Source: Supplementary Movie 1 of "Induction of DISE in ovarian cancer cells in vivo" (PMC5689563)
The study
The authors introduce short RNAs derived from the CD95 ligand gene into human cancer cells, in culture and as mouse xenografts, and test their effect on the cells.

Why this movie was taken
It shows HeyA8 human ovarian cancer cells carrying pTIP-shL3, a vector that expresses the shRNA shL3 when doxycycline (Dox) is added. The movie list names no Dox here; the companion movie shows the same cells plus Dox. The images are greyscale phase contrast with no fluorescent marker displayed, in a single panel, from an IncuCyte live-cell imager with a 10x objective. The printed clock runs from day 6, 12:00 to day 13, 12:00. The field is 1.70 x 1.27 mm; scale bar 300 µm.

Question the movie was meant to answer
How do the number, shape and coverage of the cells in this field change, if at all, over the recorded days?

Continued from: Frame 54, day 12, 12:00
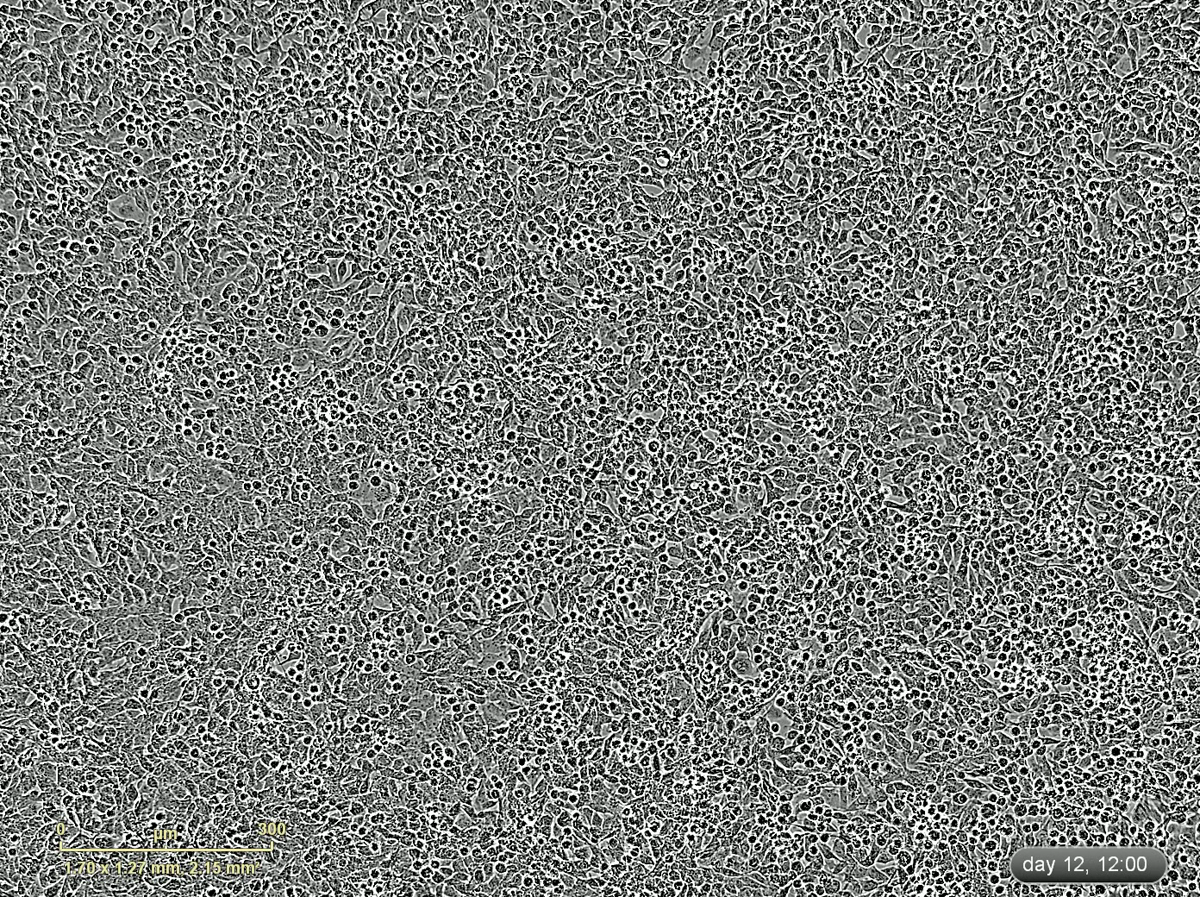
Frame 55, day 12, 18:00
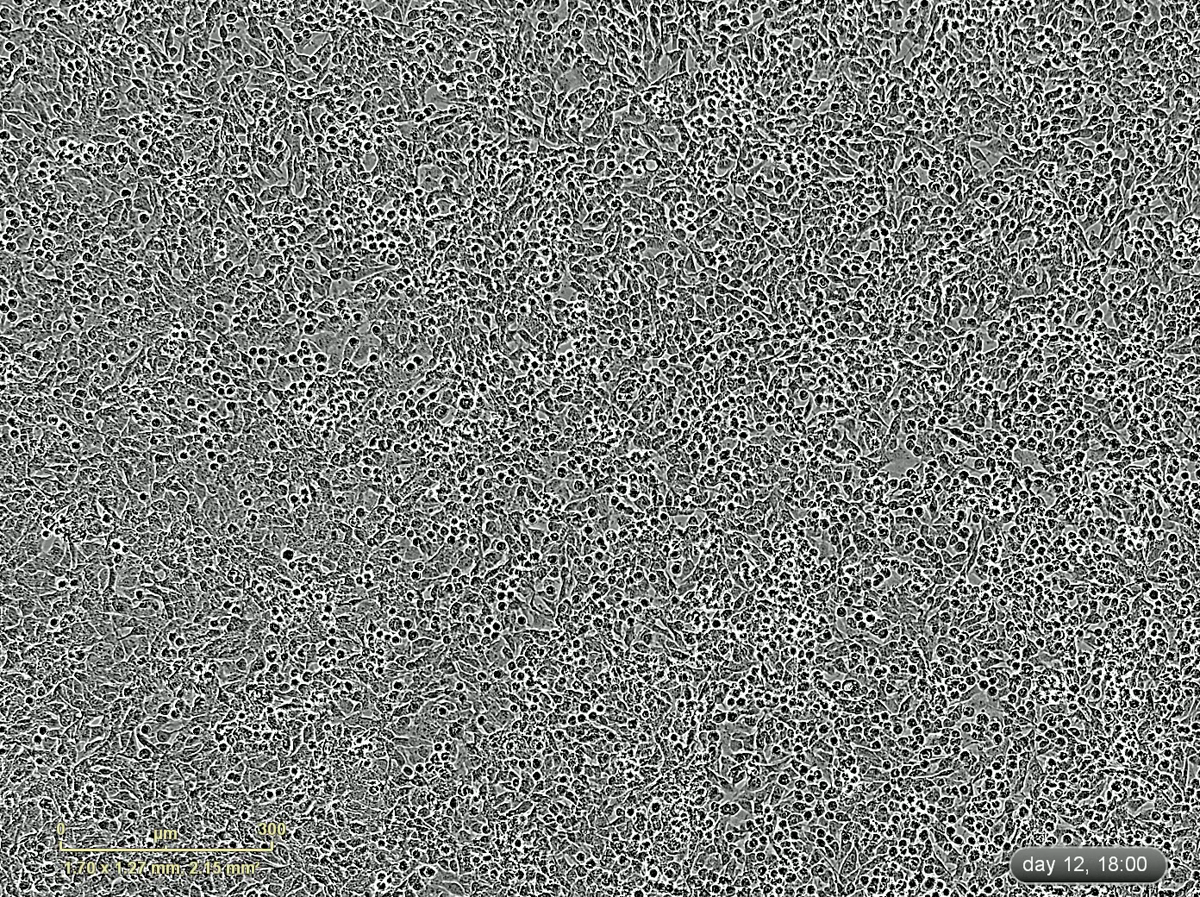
HeyA8 cells in the right half of the sheet are losing spread area as they round up. Rounded cells there are now denser and more continuous, and the spindle texture between them is shorter and more broken. New smooth spaces, the largest about 50 µm across, sit among these cells, and smaller ones also open in the upper part of the left half, so the strain is not confined to one side. One right-hand space opens close to where thin, fanned cells lay six hours ago, so those stretched cells may have retracted or let go. Another space lower down holds faint specks, which could mean a very thin cell or debris rather than clean plastic.

The space that was clear at the lower centre-right is no longer evident, so covering continues, but the balance described earlier now tips slightly toward opening. The lower left remains flatter and more continuous. A bright, round cell in the upper centre appears to persist, fitting arrest or death better than mitosis. Crowding and probably spent medium remain the likeliest drivers. Coverage is still nearly complete, and no clear net loss can be judged.

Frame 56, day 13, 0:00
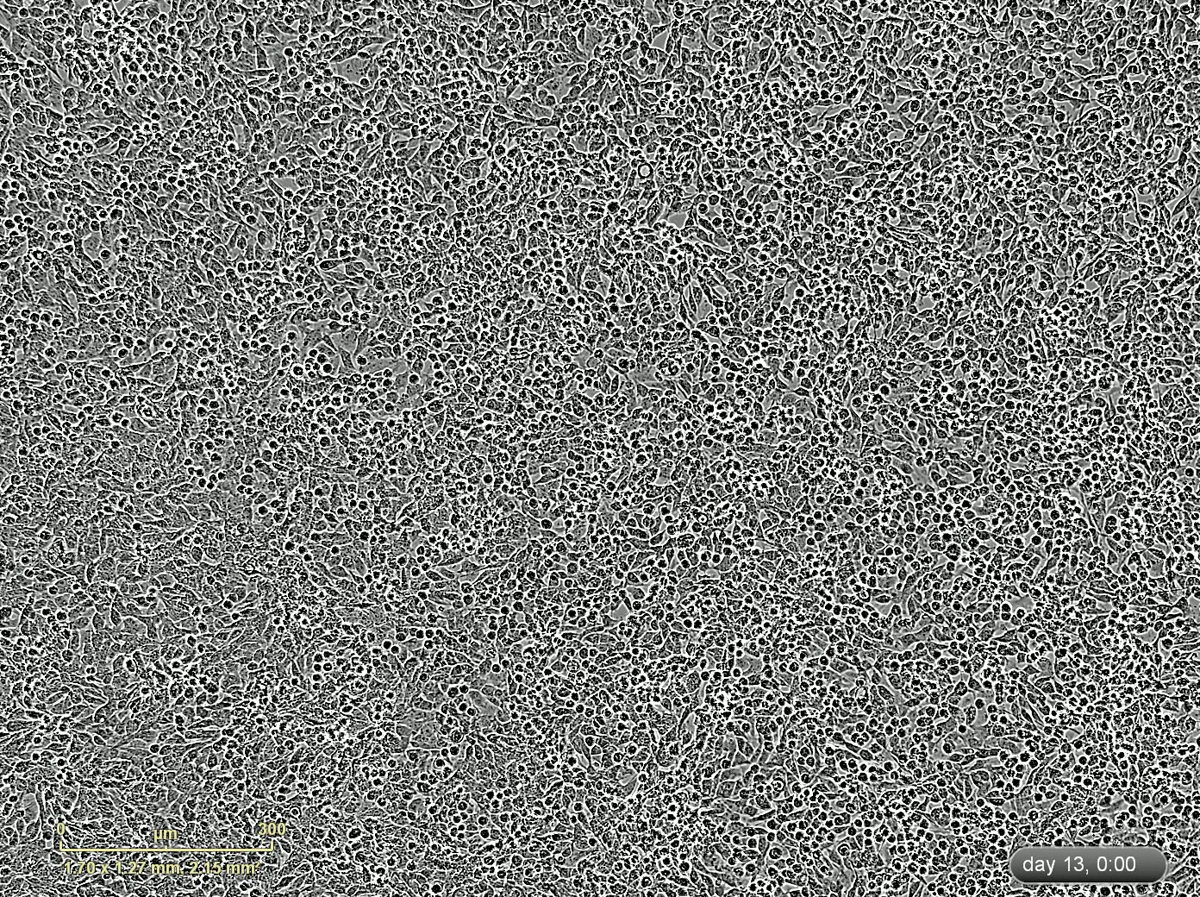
The HeyA8 sheet is patching its largest spaces while opening smaller ones, so the last interval's tilt toward opening on the right has not become progressive breakdown. Where the roughly 50 µm space lay, elongated cells now fan around a much smaller pale patch, probably because neighbours spread or were pulled across it. The space with faint specks can no longer be matched confidently. Several small angular spaces, bordered by stretched spindles and thin cells, now lie lower in the right half, so cells there are still contracting or losing grip.

Rounded cells stay dense on that side without a clear further rise, and the lower left remains flatter. The chain left of centre roughly holds its place, and the bright, round cell in the upper centre appears to persist another six hours, further weakening mitosis as its explanation. Crowding and probably spent medium still fit. Coverage stays nearly complete, without obvious net loss.

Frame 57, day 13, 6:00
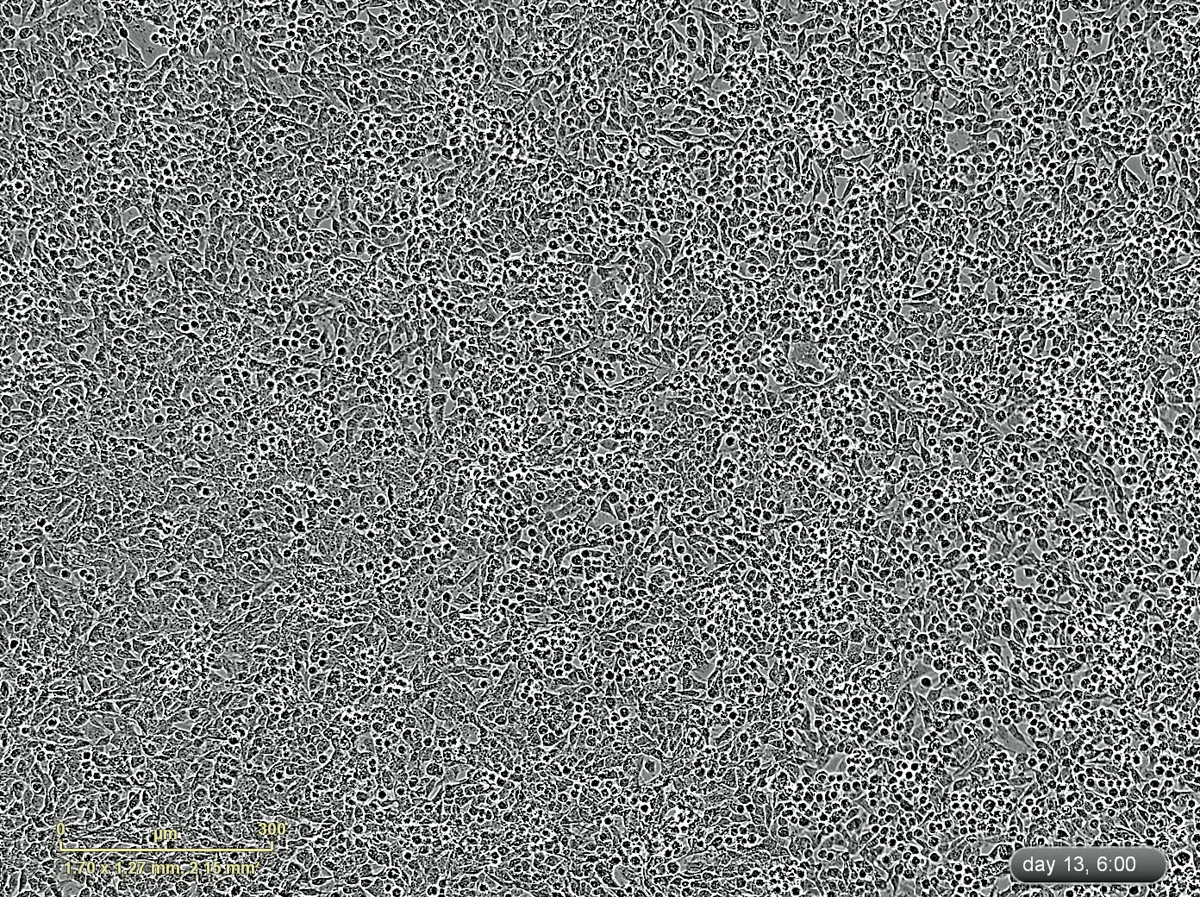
HeyA8 cells are again losing spread area slightly faster than neighbours can cover it, so the patching of the last interval did not hold. Several smooth, angular spaces up to roughly 50 µm long now lie between taut spindles in the upper right, irregular ones have opened among dense rounded cells in the lower right, and a comparable space has opened near the upper-left edge, so the strain reaches the left side too. Rounded cells do not clearly increase. Near the centre, thin fanned processes and a broad, very flat, granular cell span some of the thinned ground, so remaining cells are probably being stretched as others contract or let go. The clear spaces still occupy far less than a tenth of the layer, and such spaces have closed before, so this is not yet breakdown.

What appears to be the same bright, round cell in the upper centre now has irregular bright contents instead of a smooth interior, which favours degeneration over arrest. The lower left stays flatter and more continuous. Crowding and probably spent medium still fit best; coverage remains nearly complete, with no clear net loss.

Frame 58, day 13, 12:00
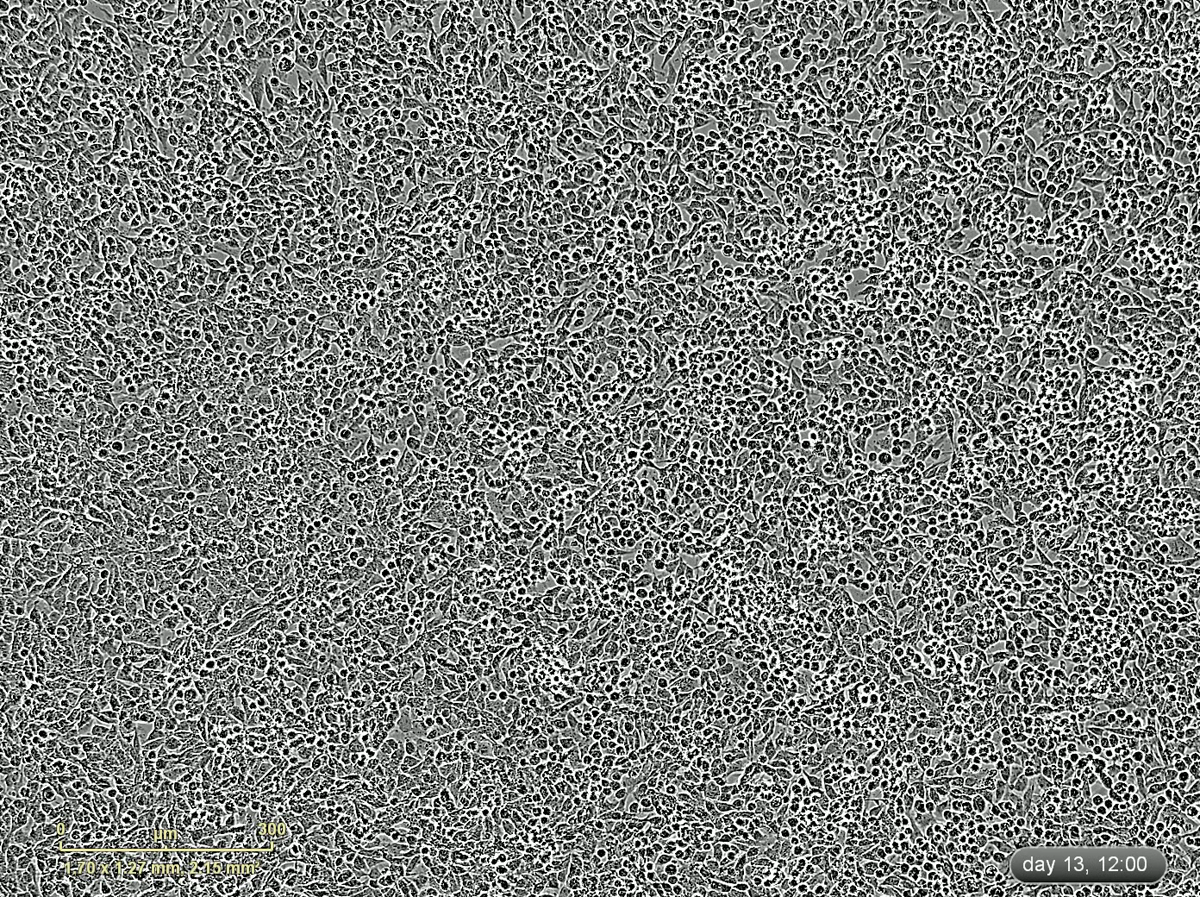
The HeyA8 sheet ends the recording still attached and nearly continuous, with local loss of spread area and local covering again offsetting each other. The upper-right spaces seen six hours ago have largely changed shape or can no longer be matched, while other angular ones, the clearest about 40 µm across, lie among rounded groups right of centre, along the right side and in the upper left. Near the middle of the right half, very thin, speckled cell margins span a wider patch with a few round cells on or beside them, so some pale ground is still covered by stretched cells. Rounded clusters remain dense there, and the lower left stays flatter.

Over the week, the cells filled the open plastic within about a day, packed into spindles, seemed to pause around day 10, then increasingly rounded up. Cell bodies are now small and tightly set, roughly twice as many in matched small areas as on day 9, so the pause was not a final ceiling; continued division, piling into a second layer and cells becoming easier to see could all contribute. Without Dox listed, this fits vigorous growth followed by extreme crowding and probably medium exhaustion. Slight leaky shL3 cannot be excluded, but no general collapse appears.

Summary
HeyA8 cells grip the plastic, crawl and divide until neighbours and nutrient supply limit them. At day 6, 12:00 they formed a dense but incomplete layer of star- and spindle-shaped cells. By day 7, 18:00 proliferation and spreading had left only slivers of open plastic, and protrusive forms had become compact and polygonal. Through day 9 the cells packed into short, locally aligned spindles, while visibly rounded cells became sparse, probably because fewer entered mitosis. Around day 10 coverage was nearly complete and packing seemed to pause.

From day 10, 18:00 small rounded cells gathered in clusters and increased until about day 13, 0:00, when the rise levelled off. Cell bodies became smaller and more closely set: by day 13 matched small areas held roughly twice as many as on day 9, so the day 10 pause was not a final plateau. Small openings appeared and were repeatedly covered, becoming slightly commoner on day 13 but still a tiny part of the layer. Crowding and spent medium are the probable causes; neither was measured. The layer never collapsed.

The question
The movie answers the question largely. Coverage is clear: open plastic at day 6, 12:00 is nearly gone by day 7, 18:00, and the sheet stays almost continuous to day 13, 12:00 despite small openings. Shape is also clear: stars and spindles become polygons, then tight spindles (day 10, 6:00), then increasingly rounded cells (days 11, 6:00 to 13, 12:00). Number clearly rises early and probably keeps rising later, but the late rise cannot be counted exactly, because cells overlap and rounding makes each one easier to see. Growth without Dox fits a largely silent hairpin. In the companion Dox movie of the same cells, with the same clock, the field stays sparse, with large flat cells and debris to day 13. Control-hairpin cells given Dox fill their field and then become crowded and cobbled by days 9–10, so the late rounding here does not need shL3.

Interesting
First, rounded cells accumulate in clusters, some of which hold their places for six hours or more. They could be crowded-out, weakly attached or dying cells, or living cells piling into a second layer. I am confident of the clustering, not of the cause. Viability dye, caspase and phospho-histone H3 markers, with and without medium changes, would separate these.

Second, openings form and are covered again, some within hours; the roughly 70–75 µm space of day 9, 12:00 took about a day and a half to shrink to a small slit. Local contraction may compete with spreading. I am fairly confident of the turnover, less so that every pale patch is bare. Membrane labelling, traction-force imaging and myosin inhibition would test it.

Third, a minority looks abnormal. One giant, vacuolated cell crawled out of the field by about day 8, 12:00, so vacuoles alone do not mean death; another broke up between day 10, 12:00 and day 11, 0:00. A refractile sphere, probably a single cell, stayed round for at least 54 hours to day 11, 0:00, far too long for normal mitosis. The giants may be polyploid, but confidence is low. A nuclear label, DNA-content measurement and imaging every few minutes would show their origin and fate.

